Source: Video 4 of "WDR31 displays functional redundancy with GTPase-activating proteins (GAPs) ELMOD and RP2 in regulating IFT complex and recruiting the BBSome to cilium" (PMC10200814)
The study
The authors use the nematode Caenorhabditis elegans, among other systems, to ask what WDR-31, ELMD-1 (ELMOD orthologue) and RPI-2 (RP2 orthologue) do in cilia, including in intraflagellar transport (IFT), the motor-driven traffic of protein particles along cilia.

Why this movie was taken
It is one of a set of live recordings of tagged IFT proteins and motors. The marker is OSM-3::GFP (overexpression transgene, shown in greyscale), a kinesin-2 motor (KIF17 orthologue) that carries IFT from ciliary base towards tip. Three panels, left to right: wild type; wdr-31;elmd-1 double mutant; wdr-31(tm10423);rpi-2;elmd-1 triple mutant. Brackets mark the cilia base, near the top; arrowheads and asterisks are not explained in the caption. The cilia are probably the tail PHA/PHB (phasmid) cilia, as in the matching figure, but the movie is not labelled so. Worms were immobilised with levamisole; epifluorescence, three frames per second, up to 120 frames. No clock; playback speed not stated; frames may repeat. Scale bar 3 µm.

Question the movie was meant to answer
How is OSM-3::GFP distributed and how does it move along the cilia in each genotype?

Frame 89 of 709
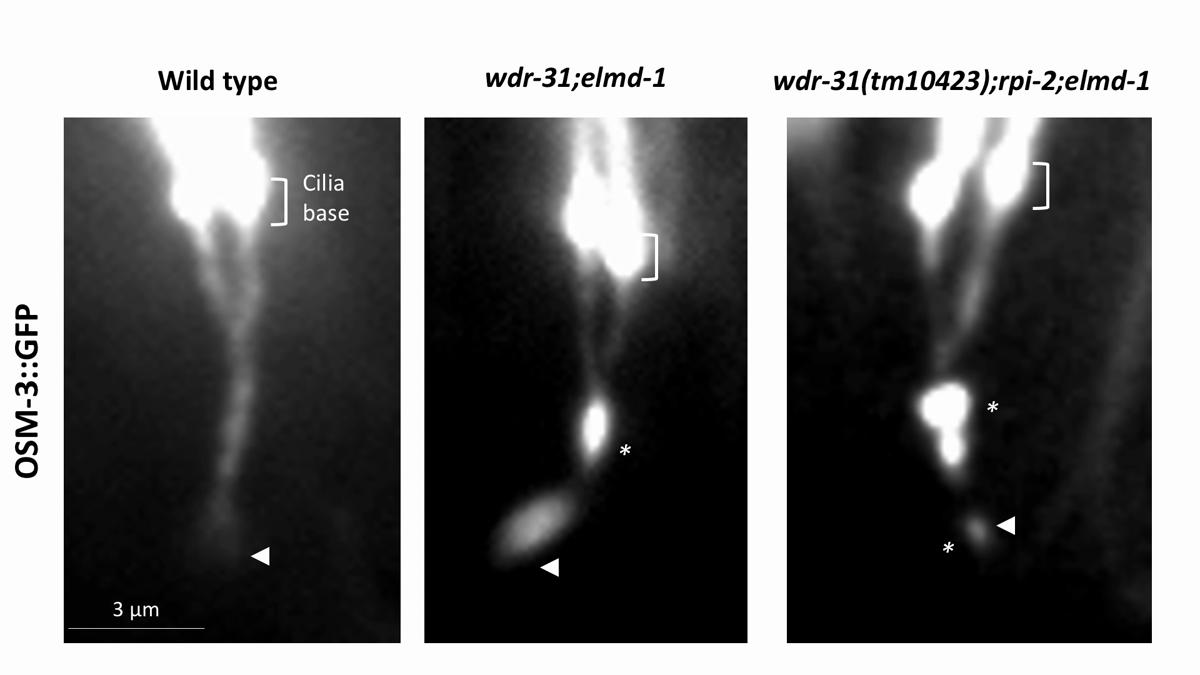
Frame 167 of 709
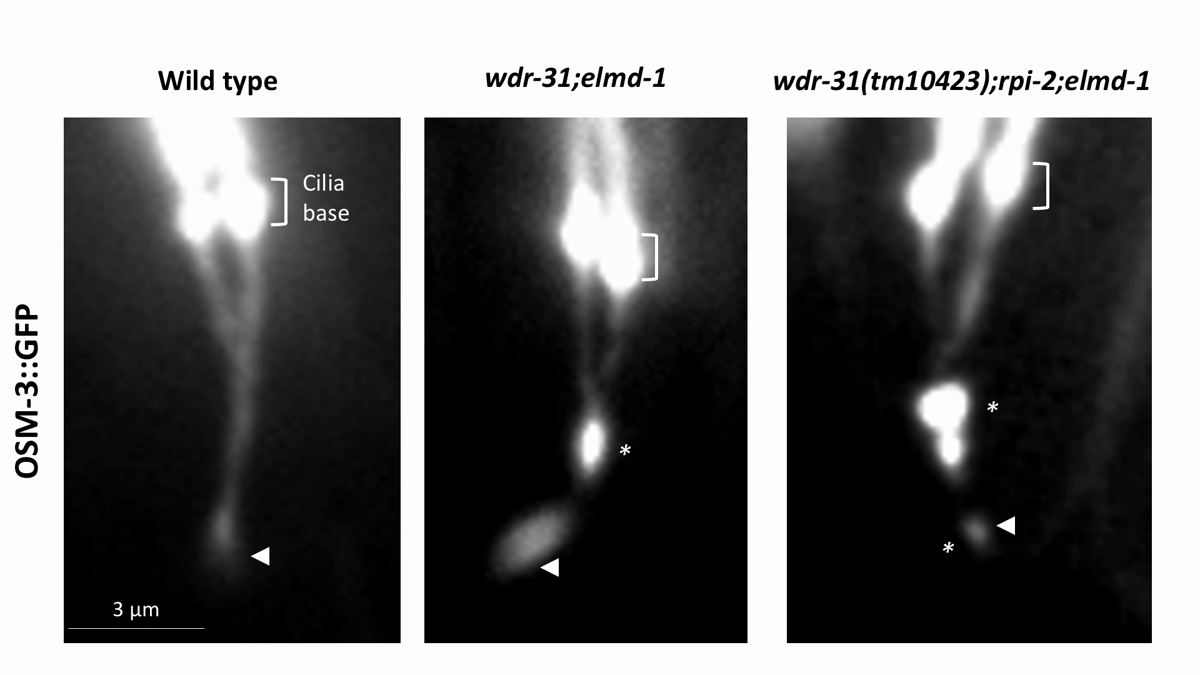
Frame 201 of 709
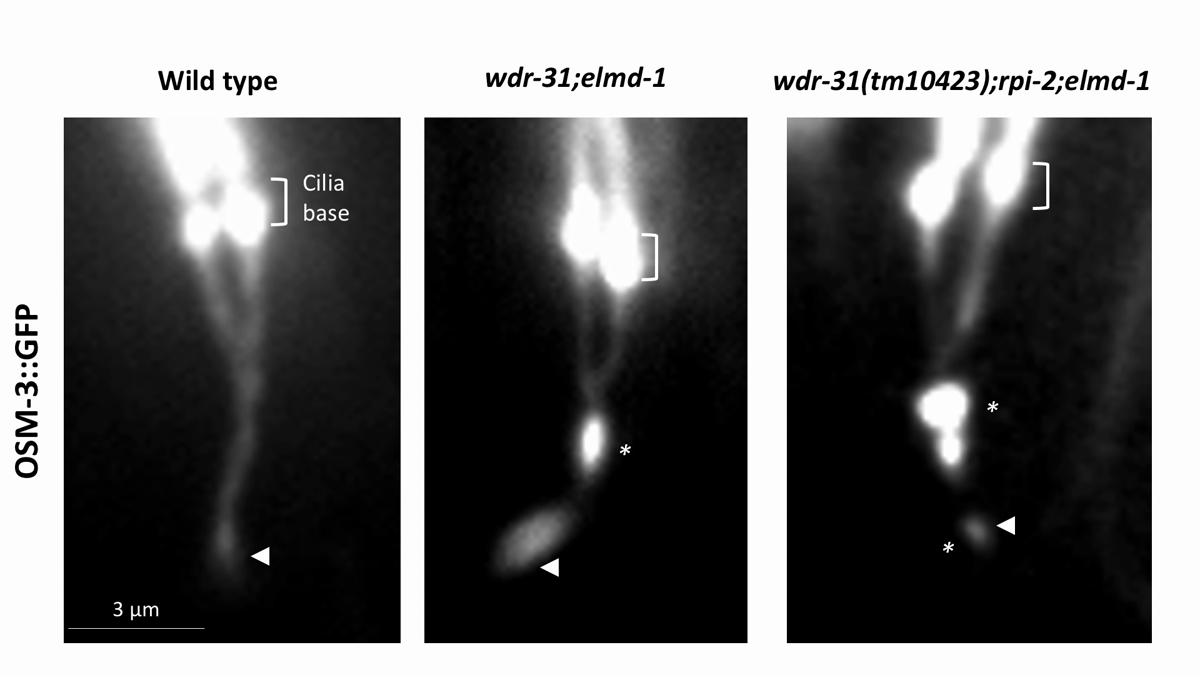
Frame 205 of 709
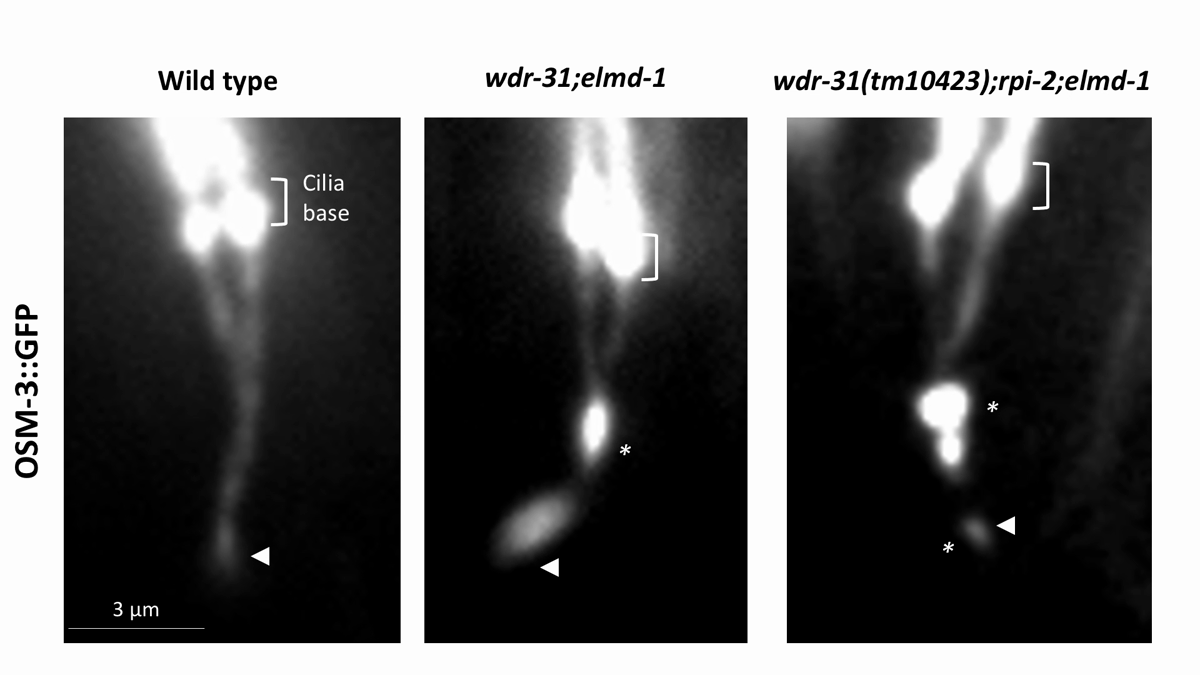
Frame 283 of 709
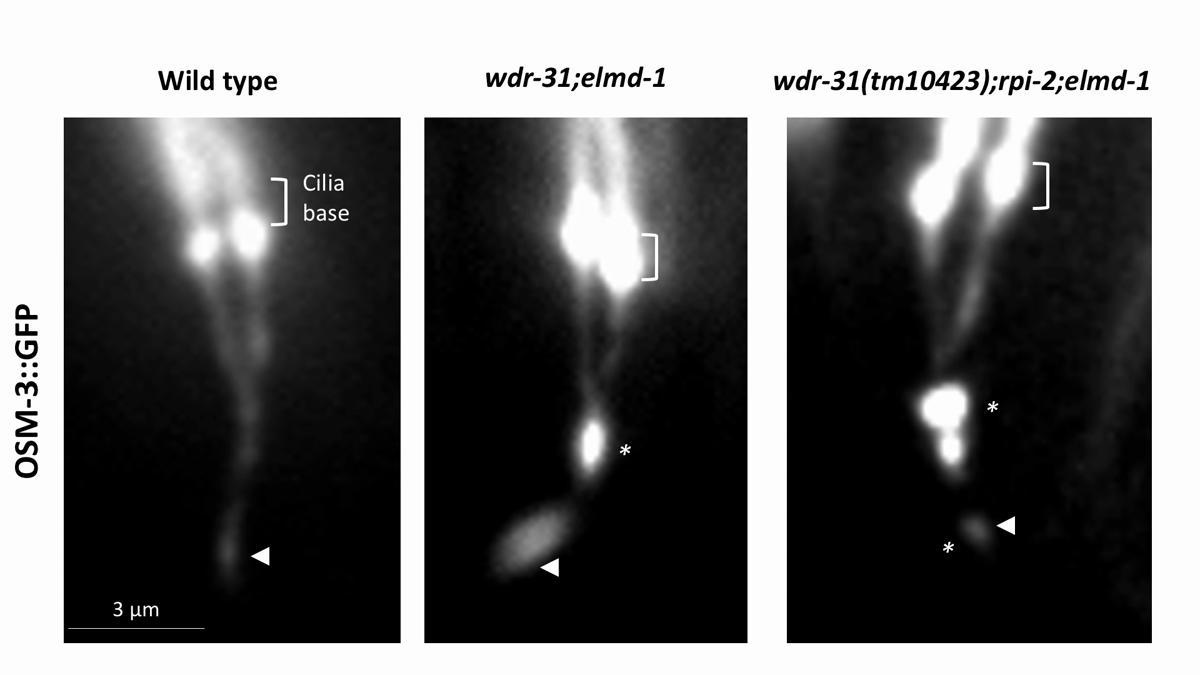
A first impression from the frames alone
Both mutants hold a dense OSM-3 clump at a similar mid-cilium position, and it does not move relative to the bases. Seen: each mutant has a saturated OSM-3 clump several micrometres beyond the bases, near where the paired cilia come together. It keeps its spacing from the bases through about 13 s (double) and 33 s (triple) of unique recording. The wild type has no lasting deposit there. Known: in worm sensory cilia the doublet-to-singlet transition and the handover from kinesin-II to OSM-3 occur part-way along. Inference: a similar position in two genotypes suggests a specific failure point, such as the handover, loading onto singlets or a local axoneme defect, rather than a random aggregate. Saturation hides exchange, and overexpression could exaggerate the deposit.

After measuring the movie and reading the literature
Stalled motor clumps partway along mutant worm cilia
In one filmed pair of cilia per mutant, the motor OSM-3 sits in a stationary clump partway along the cilium, but the two clumps barely overlap in position, other cilia of the same mutants often lack one, and the paper already marks and draws such accumulations.

The boundary-block idea needs three tests this material cannot supply: a doublet/singlet marker beside OSM-3, unsaturated photobleaching, and electron microscopy. The test I could run, position, came out against a shared site.

Worm sensory cilia use two kinesins: kinesin-II stops at the end of the middle segment and OSM-3 continues to the tip (stated in the source). The first reader saw an OSM-3 clump in each of two mutants and inferred a specific failure at that handover.

The clumps are real in 1 of 1 cilium pair per mutant and absent from 1 wild type. They keep rigid spacing from the bases, 3.52 µm (SD 0.036) and 4.38 µm (SD 0.031), through 38 and 100 unique images, or 12.7 and 33.3 s at the stated 3 frames/s. Anterograde tracks run up to each. Saturation hides turnover.

Positions differ. Along the cilium, the double clump spans about 2.8-4.1 µm and the triple about 4.1-5.8 µm, though both lie at or just past the point where the paired cilia converge. Among the OSM-3 and IFT-B examples in the movies and Figs 5 and 9A, a clump or thickening lies there in 5 of 7 triples but 1 of 7 doubles. For OSM-3 alone it is 1 of 2 in each genotype: Fig 5B shows only tip blobs. OSM-6 in the double clumps at 6.8 µm. In 0 of 4 CHE-3 triple movies is the main clump there; it lies at 1.7-2.4 µm. These are chosen examples, not frequencies.

The best reading is the paper's general accumulation of IFT material at variable sites, perhaps favouring the junction in triples. What causes the pile-up is untested here. Kinesin-II is reported unchanged in the triple, which neither proves nor excludes a handover defect. Overexpression may enlarge the OSM-3 clump, but endogenously tagged IFT-74 also clumps.

One result runs against the paper: trains in these two mutant cilia fit as slower than wild type (about 0.55 and 0.6 against 1.1-1.25 µm/s), whereas Fig 8 plots faster OSM-3 in triples. With one cilium each and unverified frame rates, I claim nothing from it.

The source marks the clumps with asterisks and draws a junction accumulation in Fig 5H, but its text gives OSM-3 only tip accumulation and no figure viewed plots clump position. My searches found no closer paper; PMC12020746 could not be opened. What remains new is two measured positions.

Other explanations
1. Specific block at the kinesin-II/OSM-3 handover or doublet-to-singlet junction (about 20%).
 For: 5 of 7 triples as above; KAP-1 (kinesin-II) fades about 3-4.5 µm from the base (my reading of Fig 5G); IFT-140 signal in mutants ends near the convergence (Fig 5E).
 Against: 6 of 7 doubles lack it; OSM-3 stills in Fig 5B have a continuous distal segment and tip blob only; 0 of 4 CHE-3 triple movies; KAP-1 reported unchanged in triples; V4 clumps barely overlap.
 Needed tests that could not be run: boundary marker with OSM-3 in the same cilium, EM, FRAP.
2. Local axoneme or membrane swelling (about 10%). For: rounded clumps; Fig 9A and V1 thickenings. Against: no EM; the authors say TEM could not be done.
3. Overexpression aggregate as sole cause (about 5%). For: 'multiple copy' transgene, saturation. Against: IFT-74::GFP is endogenously tagged and also clumps; wild type with OSM-3::GFP does not. Single-copy OSM-3 was not available, so enlargement by overexpression is untested.
4. Optical overlap of two cilia: rejected as sole cause. Overlap gives about twofold; the saturated double clump is already about sevenfold (242 against 36).

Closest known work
Nearest: PMC10200814 (source, opened). Same mutants, same kind of accumulation, junction accumulation drawn in Fig 5H, asterisks in Video 4. Left as new: only the measured positions and stability of two OSM-3 clumps, and the statement that they do not coincide.
PMC12158429 (opened, OSM-3 elbow phosphorylation): phospho-dead OSM-3 forms neurite puncta and is absent from cilia; phospho-mimic enters cilia, moves slower, no puncta; proposes activation in the middle segment. No mid-cilium OSM-3 clump in the passages read.
PMC5145144 (opened, RAB-28/BBSome): no such clump in the passages read.
PMC11217292 (abstract only): hyperactive OSM-3 absent from cilia.
PMC12020746 (Huang 2025, regional OSM-3 motility): could not be opened; untested.
Wei et al. 2012 (bbs-1/dyf-2, IFT-B at tips): known only as cited in the source.

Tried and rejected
- Looping: found; only unique frames used.
- Drift: explains the clump's apparent motion in the double.
- Bleaching as an exchange test: core pinned at 253 in the triple, unreadable.
- Passage past the clump: fluctuation in the double, but registered frames show no discrete particle; triple clipped.
- Speeds: both mutants fit slower than wild type, against the paper's faster triple (1.4 against 1.0 µm/s). Unresolved: one cilium each, few tracks, and each panel's true frame rate and scale unverified. If the frame rate differs, the 12.7 and 33.3 s durations change too.
- Retrograde: no signal above background in any panel including wild type, so uninformative.
- Wild-type panel bleaches or dims strongly (distal ratio 0.2), mutants less, so brightness cannot be compared between panels.

